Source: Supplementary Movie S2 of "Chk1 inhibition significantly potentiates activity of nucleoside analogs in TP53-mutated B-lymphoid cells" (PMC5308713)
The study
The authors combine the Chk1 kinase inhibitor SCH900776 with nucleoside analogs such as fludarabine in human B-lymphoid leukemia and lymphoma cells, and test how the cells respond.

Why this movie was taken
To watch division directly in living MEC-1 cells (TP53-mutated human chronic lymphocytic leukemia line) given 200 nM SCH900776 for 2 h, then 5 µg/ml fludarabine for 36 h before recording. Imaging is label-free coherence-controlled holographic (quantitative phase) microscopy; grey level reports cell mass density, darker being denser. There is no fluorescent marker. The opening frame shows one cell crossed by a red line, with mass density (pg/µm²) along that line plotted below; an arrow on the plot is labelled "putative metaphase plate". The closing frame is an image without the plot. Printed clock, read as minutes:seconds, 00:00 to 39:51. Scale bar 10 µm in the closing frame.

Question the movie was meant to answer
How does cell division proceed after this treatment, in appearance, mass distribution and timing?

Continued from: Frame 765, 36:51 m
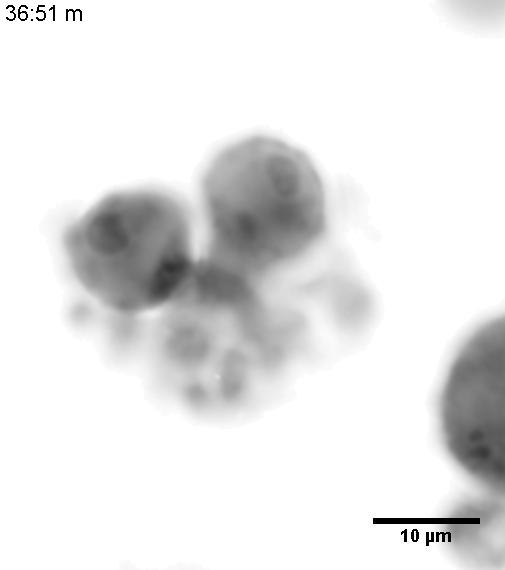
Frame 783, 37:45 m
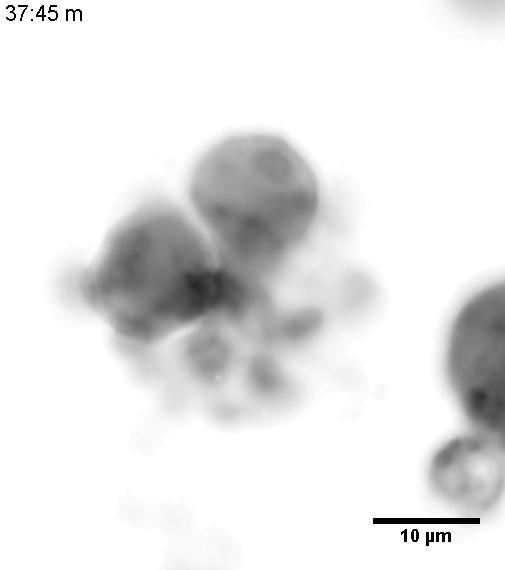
The dense body has left its rounded state and pressed into the junction lobe, so the daughter-like pair at 36:51 was another passing phase. Its waist clump first spreads into a crescent along the flank through 37:15, while a small bleb pushes out on the far side. Then, between 37:27 and 37:39, the body turns angular, shifts toward its partner and merges with the junction lobe in a dense focus about 4–5 µm wide. A contraction nearly two and a half minutes after the 35:15 squeeze is possible. However, this focus reaches only about 2.5 pg/µm², while the earlier cores exceeded about 3.2, and the body barely shrinks, so the lobe sliding over it could account for most of the added density.

The paler body stays about 12 µm wide, but its base darkens, through inflow across a still-open neck or overlap. Its oval persists with a paler centre, more like a vacuole than condensed chromatin, while the dense body's oval blurs away. The cleft narrows to a thin line without any visible final separation.

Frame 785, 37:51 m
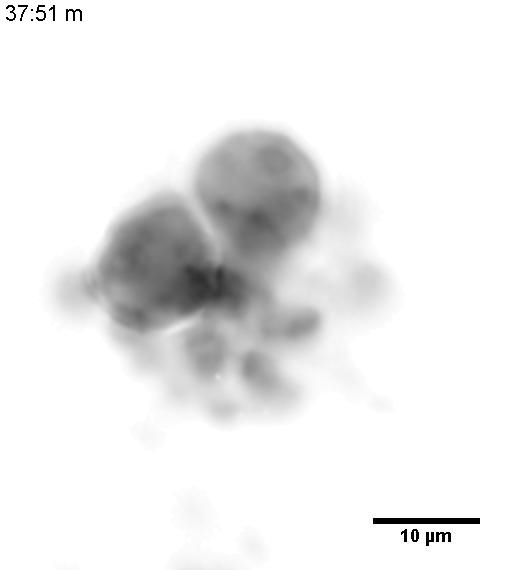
The dense body still meets the junction lobe in the same focus: over these six seconds it stays beside the waist, about 4–5 µm across and equally dense, without a new squeeze or clear release. A fine dark line now marks the focus where the body meets the junction lobe. It could be a membrane fold or the edge of one lobe lying over another, which slightly favours overlap as part of the added density. The body's outline rounds a little, while the paler body keeps its 12 µm width, darkened base and oval, so no large transfer of contents is evident. The cleft remains open along one side, and a bridge at the waist is neither shown nor excluded.

Blebs around the waist keep their arrangement, with slight stretching and outward drift. The neighbouring cells vanish together while this cell and its loose lobes stay in place, so the edges of the image were probably blanked; this is neither lysis nor washing away, and it says nothing about the treatment.

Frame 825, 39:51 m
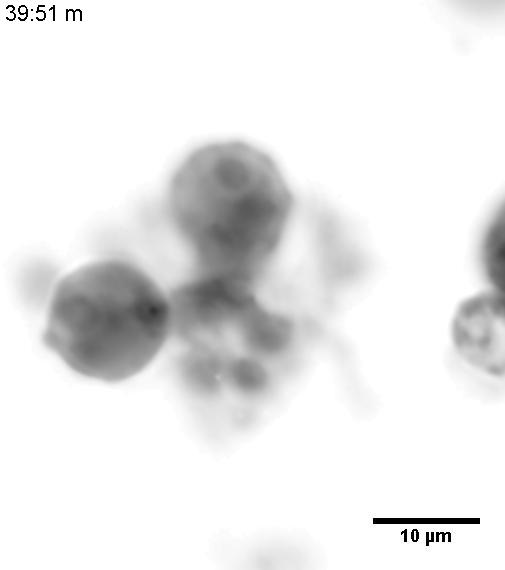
The dense body has relaxed and swung away, exposing the waist as a third compartment rather than a simple bridge between two daughters. The paler body draws into a broad neck by 38:15 and stays pear-shaped, its base running into the central lobe. The dense body rounds to about 11 µm and meets that lobe at a narrow contact. The dark focus at 37:51 has parted into a small spot inside the dense body and a patch in the lobe, so overlap contributed to it. Continuity through either junction is plausible but unproven.

No strong squeeze has followed the one at 35:15–35:30, after cycles of about two minutes or less, so myosin cycling has probably slowed or stopped. The paler body's oval persists, still unidentified.

The neighbours are back in place by 38:03, so they were never lost. One body adjoining them is strikingly mottled, perhaps a vacuolated or dying cell.

Recording ends with two similar-sized bodies of nearly equal projected mass, each about a quarter of the starting cell, the denser only slightly so, and the rest in the central lobe and blebs. Clean division was not seen in 40 minutes, and neither failed cytokinesis nor apoptotic fragmentation is established. One cell without markers cannot assign this to the drugs.

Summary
In a dividing cell, the spindle aligns chromosomes, anaphase separates them, and a myosin-driven ring splits the cytoplasm. Blocking Chk1 after fludarabine could let a p53-defective cell reach this stage with damaged or under-replicated DNA. This MEC-1 cell began round, about 20 µm wide, with a putative metaphase plate (00:00). The plate blurred, partly returned and became a ragged mass by 08:03, perhaps through rolling. A first bleb emerged at 08:27 and blebs stood on most sides by 09:15, without visible anaphase. By 11:39 the main body had given about two fifths of its projected mass to blebs, while the total held within about 3%; with continued bleb turnover through 17:00, this suggests a powered cortex and a largely intact membrane. A notch and internal boundary appeared at 21:24–21:30, a constriction deepened from 22:12, and two main bodies had formed by 25:18. Dense material then compacted and spread repeatedly in one body, probably through cortical contraction, although overlapping lobes contributed. The pair looked daughter-like at 36:51, but the dense body pressed into the junction lobe by 37:39. At 39:51 two bodies of similar size and mass remained beside a central lobe and blebs, without demonstrated separation.

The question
The movie answers partly. Division looked highly abnormal: a putative plate (00:00) gave way to blebbing over the whole surface (11:39), before any visible segregation. In the untreated companion movie, by its printed clock, a plate at 01:07 was followed by elongation by 03:59, a furrow with paired dense masses by 04:49 and two rounded daughters by 05:54, without blebbing over the whole dividing cell. Here constriction began 21–22 minutes into recording and produced two bodies by 25:18. Projected mass shifted unevenly between and within bodies (25:18, 33:45), yet by 36:51–39:51 each held about a quarter of the starting total, the rest lying in the junction and blebs. Clean division was not seen by 39:51. Metaphase duration is unknown because its start was not recorded. Without DNA or death markers, disordered cytokinesis and apoptotic fragmentation cannot be separated, and overlap complicates mass distribution. One treated and one untreated cell cannot establish a drug effect; more cells and single-drug controls are needed.

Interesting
First, dense cores recurred about every one and a half to two minutes from 26:42 to 35:27 (26:42, 28:15, 30:15, 31:51, 33:15, 35:15–35:27), then stopped apart from a weak focus at 37:39. Similar cores came and went earlier, as at 13:36, 18:54 and 23:48. This could be a myosin-driven cortical oscillation, as known in cells with unstable polar contractility. Confidence is moderate, because rolling lobes also add projected mass and the darkest cores exceed the display range. Tomographic imaging with labelled myosin, with and without ROCK inhibition, would test it.

Second, blebbing preceded the first visible partition by about 13 minutes. Contractility may have risen across the cortex before a furrow was positioned, or death may have begun in mitosis. The order is clear, the cause uncertain. Labelled histone, RhoA and caspase reporters would distinguish these; caspase inhibition would test whether blebbing needs apoptosis.

Third, an 8 µm lobe, smooth from 18:42, drifted clear by 24:12. The cell may have shed cytoplasm as a sealed fragment, but it carried only about 5% of the starting projected mass, so it cost the main bodies little. Confidence is fairly high for separation, low for its contents. Labelling membrane, DNA and mitochondria would test what it contains.

